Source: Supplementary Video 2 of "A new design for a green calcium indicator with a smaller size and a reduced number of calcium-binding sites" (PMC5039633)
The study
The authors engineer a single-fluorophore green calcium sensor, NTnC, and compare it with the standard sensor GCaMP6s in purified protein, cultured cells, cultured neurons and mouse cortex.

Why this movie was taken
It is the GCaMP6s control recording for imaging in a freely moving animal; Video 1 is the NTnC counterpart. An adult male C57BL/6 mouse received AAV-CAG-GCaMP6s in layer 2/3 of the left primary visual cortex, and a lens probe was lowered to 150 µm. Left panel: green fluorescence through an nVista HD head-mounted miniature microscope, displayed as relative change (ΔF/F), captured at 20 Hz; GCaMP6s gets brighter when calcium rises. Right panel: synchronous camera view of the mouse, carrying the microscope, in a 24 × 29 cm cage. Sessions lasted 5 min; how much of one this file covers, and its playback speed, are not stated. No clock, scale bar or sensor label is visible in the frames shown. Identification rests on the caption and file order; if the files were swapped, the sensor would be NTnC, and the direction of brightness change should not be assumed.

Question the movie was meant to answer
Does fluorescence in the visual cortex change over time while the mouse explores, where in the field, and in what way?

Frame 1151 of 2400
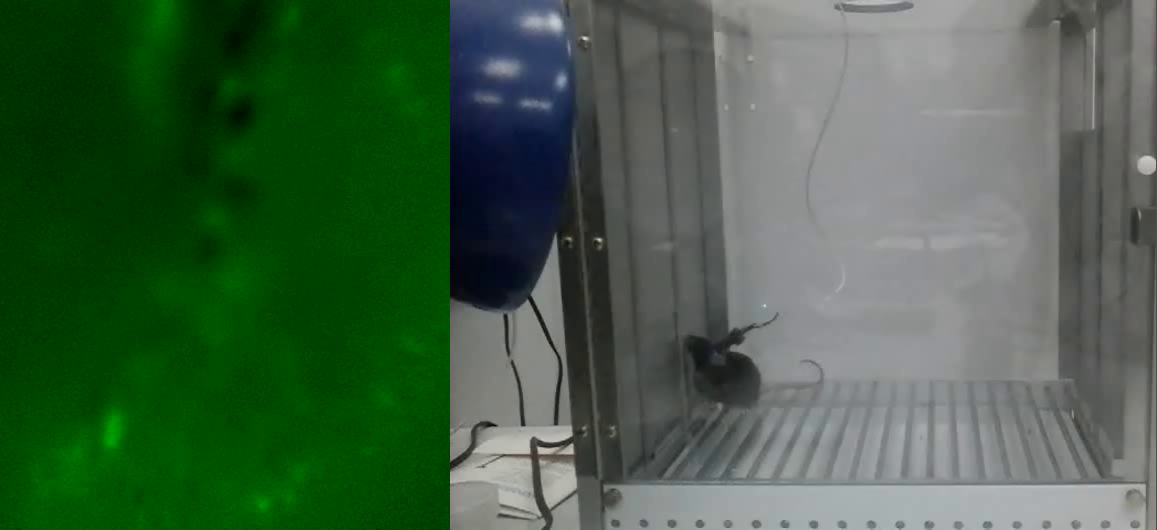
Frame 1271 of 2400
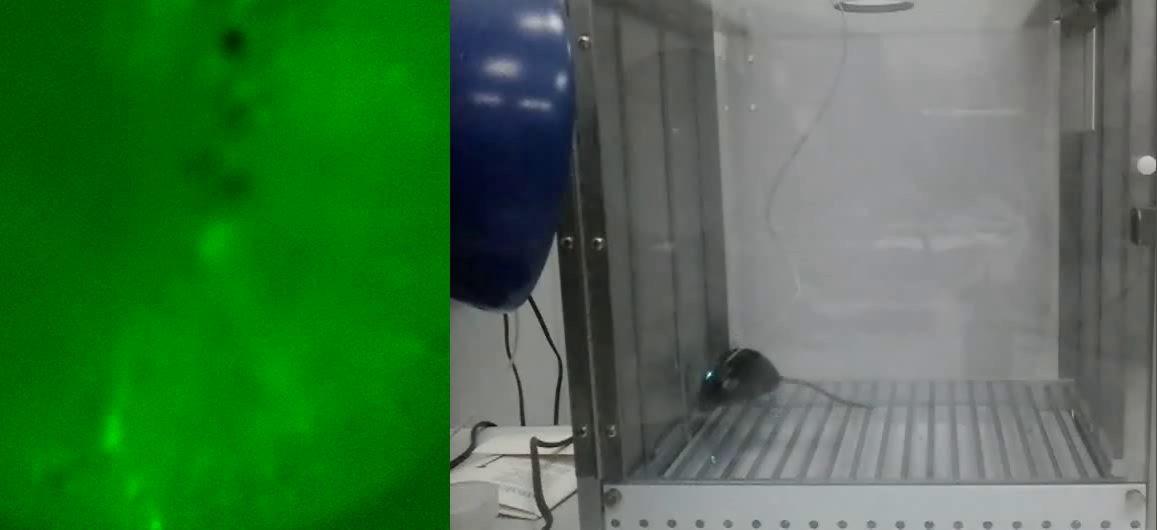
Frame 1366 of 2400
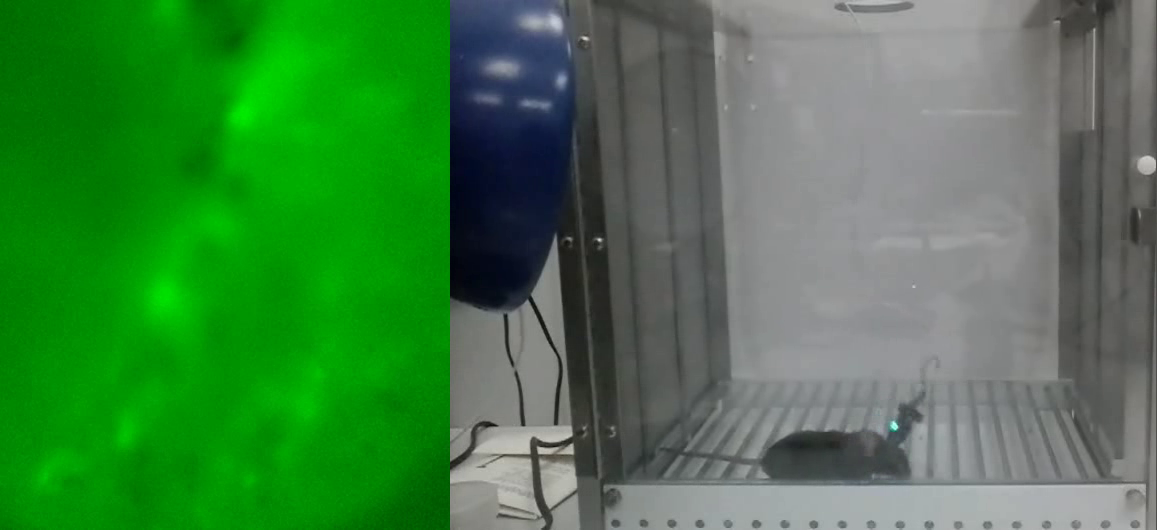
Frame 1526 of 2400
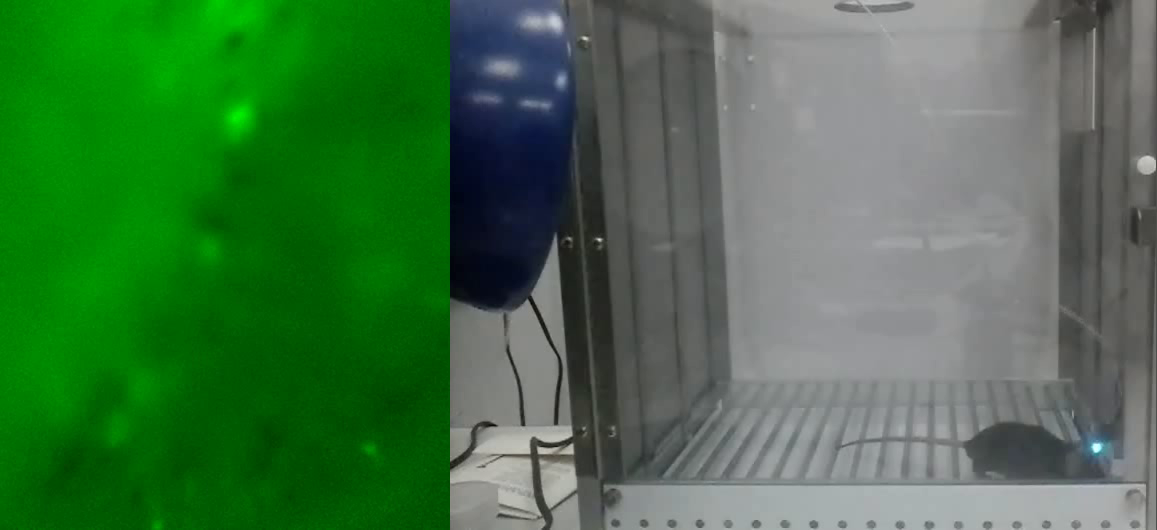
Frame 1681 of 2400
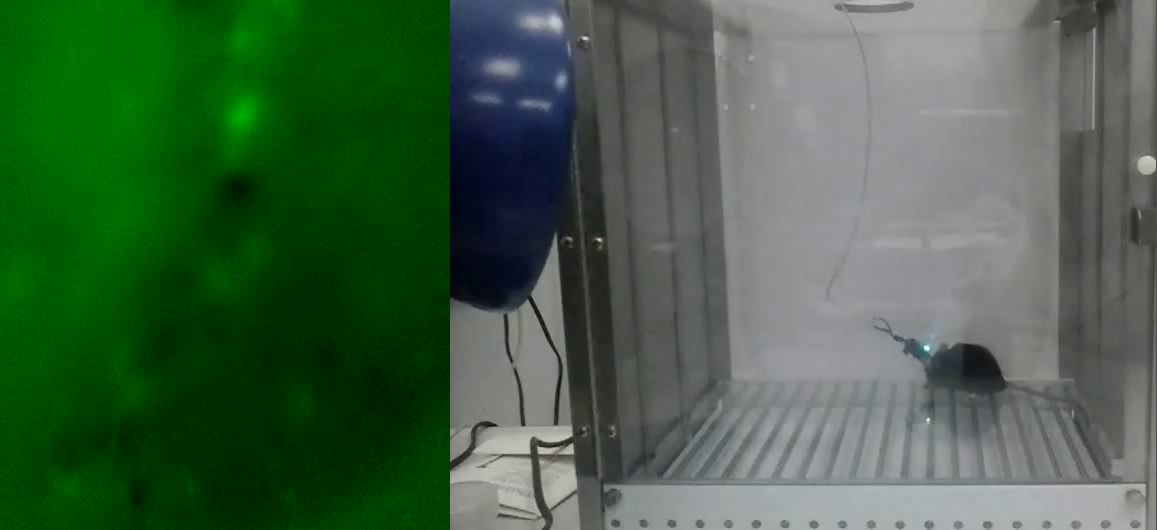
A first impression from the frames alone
One cell-sized site bursts twice, each time while the population glow is low or falling. Seen: a compact spot becomes about four times as bright as its surroundings near 1095, and a spot at nearly the same place flares at 1937-1981. Both happen while the shared glow is falling or low, and contrast halves over about 16-20 frames. Established: a GCaMP6s signal that rises and then decays gradually is expected for a burst. Inference: this may be a neuron recruited when the rest of layer 2/3 quiets, such as a movement-suppressed cell or one driven by a particular view. Two events cannot separate this from chance.

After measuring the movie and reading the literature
One cell fires twice; paper already plots it
One spot in the visual cortex of a freely moving mouse flashes twice in two minutes as an ordinary calcium-reporting cell should, the paper already plots this same cell over five minutes, and both flashes peak at a dip in the surrounding glow, which two events picked from many cells cannot tell from chance.

First, what is not tested: whether this cell favours quiet moments. That needs all of its roughly ten session events scored against raw glow; the movie holds two, and the published trace has the surrounding signal removed.

What is seen: at one place in the lower mid-field, contrast with the surrounding ring is flat for two minutes except for two transients, peaking at frames 1097 and 1945, each more than 20 times the resting noise. Footprint (r 0.985), decay (half in 17-18 frames) and baseline-corrected size (102 and 114) repeat in both. One calcium-reporting source is the simplest reading. 'Four times as bright' is an effect of the arbitrary display zero, and the spot, about 40 um wide, is blurred rather than truly soma-sized.

The paper already plots this cell. Fig. 6d's yellow filter sits within about 2% of the field of the spot, and its event interval is 42.5 s against 42.4 s here. The other coloured cells, used without yellow, place the movie 27.6-28.4 s into the session, against about 27.5 s from yellow; four of those six match by eye and two do not. The file therefore plays in real time and covers about 27.5-147.5 s. The cell fires about ten times in 300 s, near the dataset's mean rate. Supplementary Figs 17 and 18 show anaesthetised sessions, not this one.

The link to quiet moments is suggestive but weak. In its favour, both bursts (2 of 2) peak exactly at a minimum of the detrended glow, with p 0.003, 0.020 or 0.057 as tolerance widens, and no other of 17 repeat-event sites does this. Level and slope tests give p 0.012-0.048. Against it, the second burst begins at median glow, 25 of 27 dips have no burst here, and correcting for 17 or 18 sites leaves 0.05 at best. The field as a whole does not behave so: the other 76 events show no preference for dips, and glow was falling during only 32 of 78 rises although it falls 54% of the time.

Behaviour does not explain both: the mouse is still at the left rear for the first and moving in the front right corner for the second. Gaze is unknown.

Cells less active during running are already known in mouse V1 (PMC5030095). Verdict: a real, ordinary, already plotted cell. Chance plus selection is about 78% likely, recruitment in quiet moments about 10%. The cause of the dips is untested.

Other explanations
(a) Cell recruited when the population quiets. For: 2 of 2 peaks at dip minima, only such site of 17; uncorrected p 0.012 for detrended level. Against: event 2 starts at median glow; 25 of 27 dips have no event; borderline or lost after correction for sites and tolerance. About 0.12.
(b) Movement-suppressed cell. For: mouse nearly still at event 1 (motion 2nd-3rd percentile); glow follows motion (r about 0.49, lag 0-0.4 s). Against: at event 2 motion is at the 52nd-71st percentile, so 1 of 2 events fits. About 0.03.
(c) Place- or view-driven cell. Against place: left rear at event 1, front right corner at event 2. Gaze unmeasured, so view not excluded. About 0.04.
(d) Artefact of focus, motion, saturation or display. Against: spot and ring track at r 0.996 outside events, residual SD 4.3 versus peaks near 100; the authors' source extraction found the same cell. Below 0.01 for the transients; display scaling does explain 'fourfold'.
(e) Two cells stacked at one place. Against: footprints match and the paper gives one filter both events. Not strictly excluded: whole-field registration between the events failed (r 0.03, meaningless 79 px shift). About 0.03.

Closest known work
PMC5039633 (source, opened): the same cell and same 2 events, plotted; glow relation not tested.
Nearest elsewhere, PMC5030095 (opened, passages): head-fixed mouse V1 layers 2/3 and 4; in darkness 10 +/- 1% of neurons reduce activity during locomotion. Same: quiet-state V1 cells are known. Differs: head-fixed, two-photon, identified types, locomotion and not glow.
PMC6448874 (opened, passages): neuropil contaminates V1 miniscope signals. Same: why brightness against surroundings misleads. Differs: anaesthetised, gratings.
PMC4285095 (opened, passages): weakly correlated 'soloists' in macaque IT.
PMC5519560 and PMC11934222 (abstracts only): coherent neuropil in mouse V1; a minority of anticorrelated rat frontal neurons in nonREM sleep.
Left as new: only the unpublished coincidence of 2 bursts with 2 glow dips, not established.

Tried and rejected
Two cells: footprints argue against; whole-field registration failed and is not used. Movement suppression: fits 1 of 2 events. Field-wide recruitment at low glow: not seen; the 78 events lean to higher or rising glow. Repeated-frame and saturation checks: nothing. Video 1 control: too weak to decide. One script returned nothing and was redone as a check. Figure times read by eye, about +/-0.5 s. Site counts differ, 18 or 17, because events were grouped slightly differently. My first report overlooked the dip-minimum coincidence; a check tests it and I lowered the confidence in chance.

